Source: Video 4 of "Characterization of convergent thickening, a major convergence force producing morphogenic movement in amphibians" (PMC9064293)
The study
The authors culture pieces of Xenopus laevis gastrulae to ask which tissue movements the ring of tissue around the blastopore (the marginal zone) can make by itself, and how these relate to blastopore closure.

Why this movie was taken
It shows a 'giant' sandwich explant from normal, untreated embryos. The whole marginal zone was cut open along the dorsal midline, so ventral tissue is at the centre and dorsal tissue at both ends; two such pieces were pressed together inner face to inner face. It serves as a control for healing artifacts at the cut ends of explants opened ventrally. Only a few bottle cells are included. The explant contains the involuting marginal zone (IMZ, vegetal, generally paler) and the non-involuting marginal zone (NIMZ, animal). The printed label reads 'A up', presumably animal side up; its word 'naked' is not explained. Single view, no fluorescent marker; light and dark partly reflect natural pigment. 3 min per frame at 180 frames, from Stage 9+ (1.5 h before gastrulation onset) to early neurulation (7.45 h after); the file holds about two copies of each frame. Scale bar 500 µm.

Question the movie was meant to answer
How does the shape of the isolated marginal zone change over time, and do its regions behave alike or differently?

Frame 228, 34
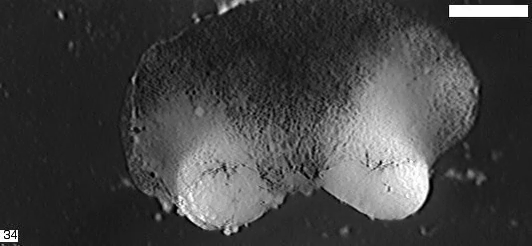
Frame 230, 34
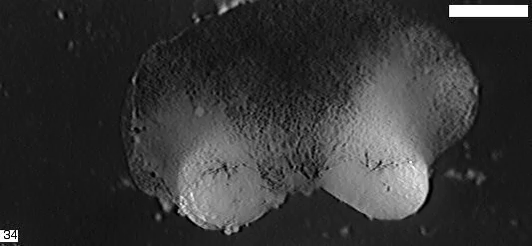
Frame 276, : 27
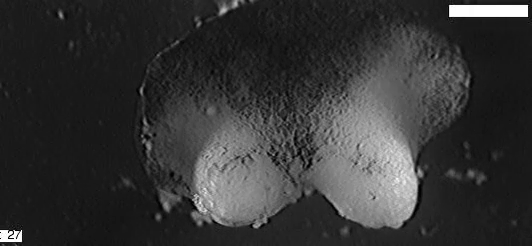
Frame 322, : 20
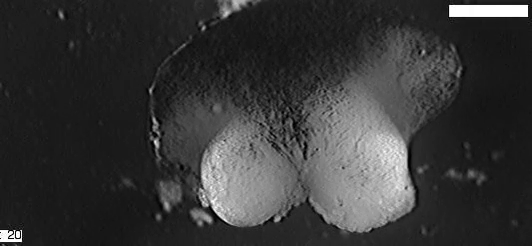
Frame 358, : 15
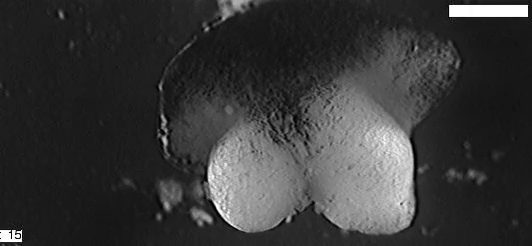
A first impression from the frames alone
Split dorsal ends converge for hours but form blunt, rounded lobes instead of a long extension. Both dorsal sectors come from normal embryos and are followed to early neurulation, when dorsal marginal tissue in other explants usually extends strongly. Here the lobes swing together and round up, and their tips advance only a little and stay blunt. Strong extension may need the dorsal midline to stay whole, with intercalating tissue on both sides, so halving it and leaving a free cut edge could weaken or redirect it. Other possibilities are a flat geometry that turns extension into curling and thickening, extension hidden along the viewing axis, or loss of midline tissue during cutting.

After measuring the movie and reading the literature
Split dorsal ends converge; left stays round
In one filmed frog explant cut through the back midline, the two dorsal ends swing together; by early neurulation the left end is still round and the right end has lengthened modestly, but with one explant, no tissue stain and no side view, the film cannot show whether splitting the midline is the cause.

Three tests that the idea needs could not be run: no second explant of this type is among the movies, there is no side view, and no tissue is stained. What follows is one explant with two ends.

The marginal zone of a frog gastrula normally narrows and thickens, and then its dorsal sector elongates. Here the ring was cut through the dorsal midline, so half of the dorsal territory lies at each end, on two sheets pressed face to face.

Both ends converge: the gap between them falls from 1064 um at G+2 h to 462 um at G+4.25 h and 51 um at G+7.4 h. Both tips hardly advance in the last three hours (13 and 90 um). Only one of the two lobes is round: the left has a length/width of about 1.16, the right about 1.5.

Surface tracking shows little directional stretch on the left (1.07, 1.17) and some on the upper right (1.13, 1.48). One midline-intact dorsal explant, Video 7, gives 2.55 and 2.58 by the same method. But the ventral control also reaches 1.51 in its second window, across rather than along the explant, so the right-hand value is suggestive only.

The comparison with intact explants is weaker than it first looks. All four extend in the end. Yet at G+7.4 Video 24 has a shape ratio of about 1.6, close to the right lobe, and the giant without bottle cells, the closer match to this explant, is round near G+5 and blunt near G+6.5 before becoming long by about G+8. The film ends at G+7.45, so delay is a serious rival. Each lobe should also hold roughly half the dorsal tissue of a standard giant (inference).

The proposed cause, that extension needs a whole midline, cannot be decided. The half-sheets may heal into a midline folded round each edge. A lithium giant extends while its vegetal end stays a blunt knob, so blunt tips do not mean failed extension. The difference between the ends could reflect an uneven cut.

I favour the geometric reading, at about 50%: dorsal tissue at a healed edge, swung towards a converging ventral centre, extends late, obliquely and partly out of view.

The paper plots this preparation only to about G+2.5 h; I did not find the late shapes discussed in the passages read. The nearest paper opened (PMC5896886) reports split notochords and reduced or misdirected elongation in mechanically loaded giants. What remains new is small: the late shapes of two ends of one unloaded, dorsally cut explant.

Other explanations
1. Late extension, film ends too soon (about 20%). For: the intact giant without bottle cells is round near G+5, blunt near G+6.5 and long by about G+8; Video 4 has few bottle cells and ends at G+7.45; the upper right lobe's ratio rises in the last window (1.13 to 1.48). Against: Videos 7 and 24 are already long at G+7.4. Test missing: a longer film.

2. Midline mesoderm lost or cut off-centre (about 15%). For: the two ends differ (1.16 against 1.5). Against: no direct sign of loss. Test missing: stain.

3. Extension needs an undivided midline flanked on both sides, the first reader's idea (about 10%). For: 4 of 4 opened explants with an intact dorsal sector extend eventually. Against: 1 of 2 split ends lengthens to about 1.5, near Video 24's 1.6; the lithium giant, described as dorsal in all sectors, extends; PMC2223072 reports that contact with ectoderm or weakly induced mesoderm also polarises chordamesoderm; apposed half-sheets may restore a midline round the edge. Test missing: paired cuts beside the midline.

4. Extension along the line of sight as the main cause (about 3%). For: left-lobe area growth. Against: no rod seen. Test missing: side view.

5. Artefact of tracking or display (about 2%). Gap and tip rows do not depend on tracking; doubled frames and the brightness step do not move tissue. The tracked ratios, however, have a control value as high as 1.51.

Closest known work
Nearest opened paper: PMC5896886 (Shook et al. 2018, passages). Same: giant sandwiches in which dorsal halves can stay apart; notochords often split or unfused, elongation less than in unloaded giants and, under added strain, sometimes in another direction; explant MIB starts in an arc with unanchored ends. Differs: dorsally centred, mechanically loaded, stained. Left as new: only the late shapes of the two ends of one dorsally cut, unloaded giant.

PMC9064293 (source, passages): same explant and its early convergence; late extension not discussed in the passages read.

PMC2223072 (passages): contact with the notochord-somite boundary or other tissue polarises chordamesoderm; cell-level, no midline cut.

PMC2814847: abstract only. Keller and Danilchik 1988, Shih and Keller 1992 and Poznanski 1997 are cited in the source but were not opened, and may hold relevant cases.

Five searches gave no paper on extension of dorsal ends cut at the midline; older non-open literature is not covered.

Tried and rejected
Whole-explant segmentation leaked into background and lost the dark NIMZ. First long tracking run had no reverse check; used only as an unchecked counter-indication. A checked run returned no output and was replaced by a check. Tip movement was not compared between movies, because explants drift; hand-read neck-to-tip lengths were used. Video 8's caption gives 8 h but its frame count suggests about 10 h; 3 min per pair of frames was assumed. Earlier wording that extension is simply 'far more' in all midline-intact explants by the same age was dropped: Video 24's shape ratio is close to the right lobe's and Video 2 right is blunt until late.

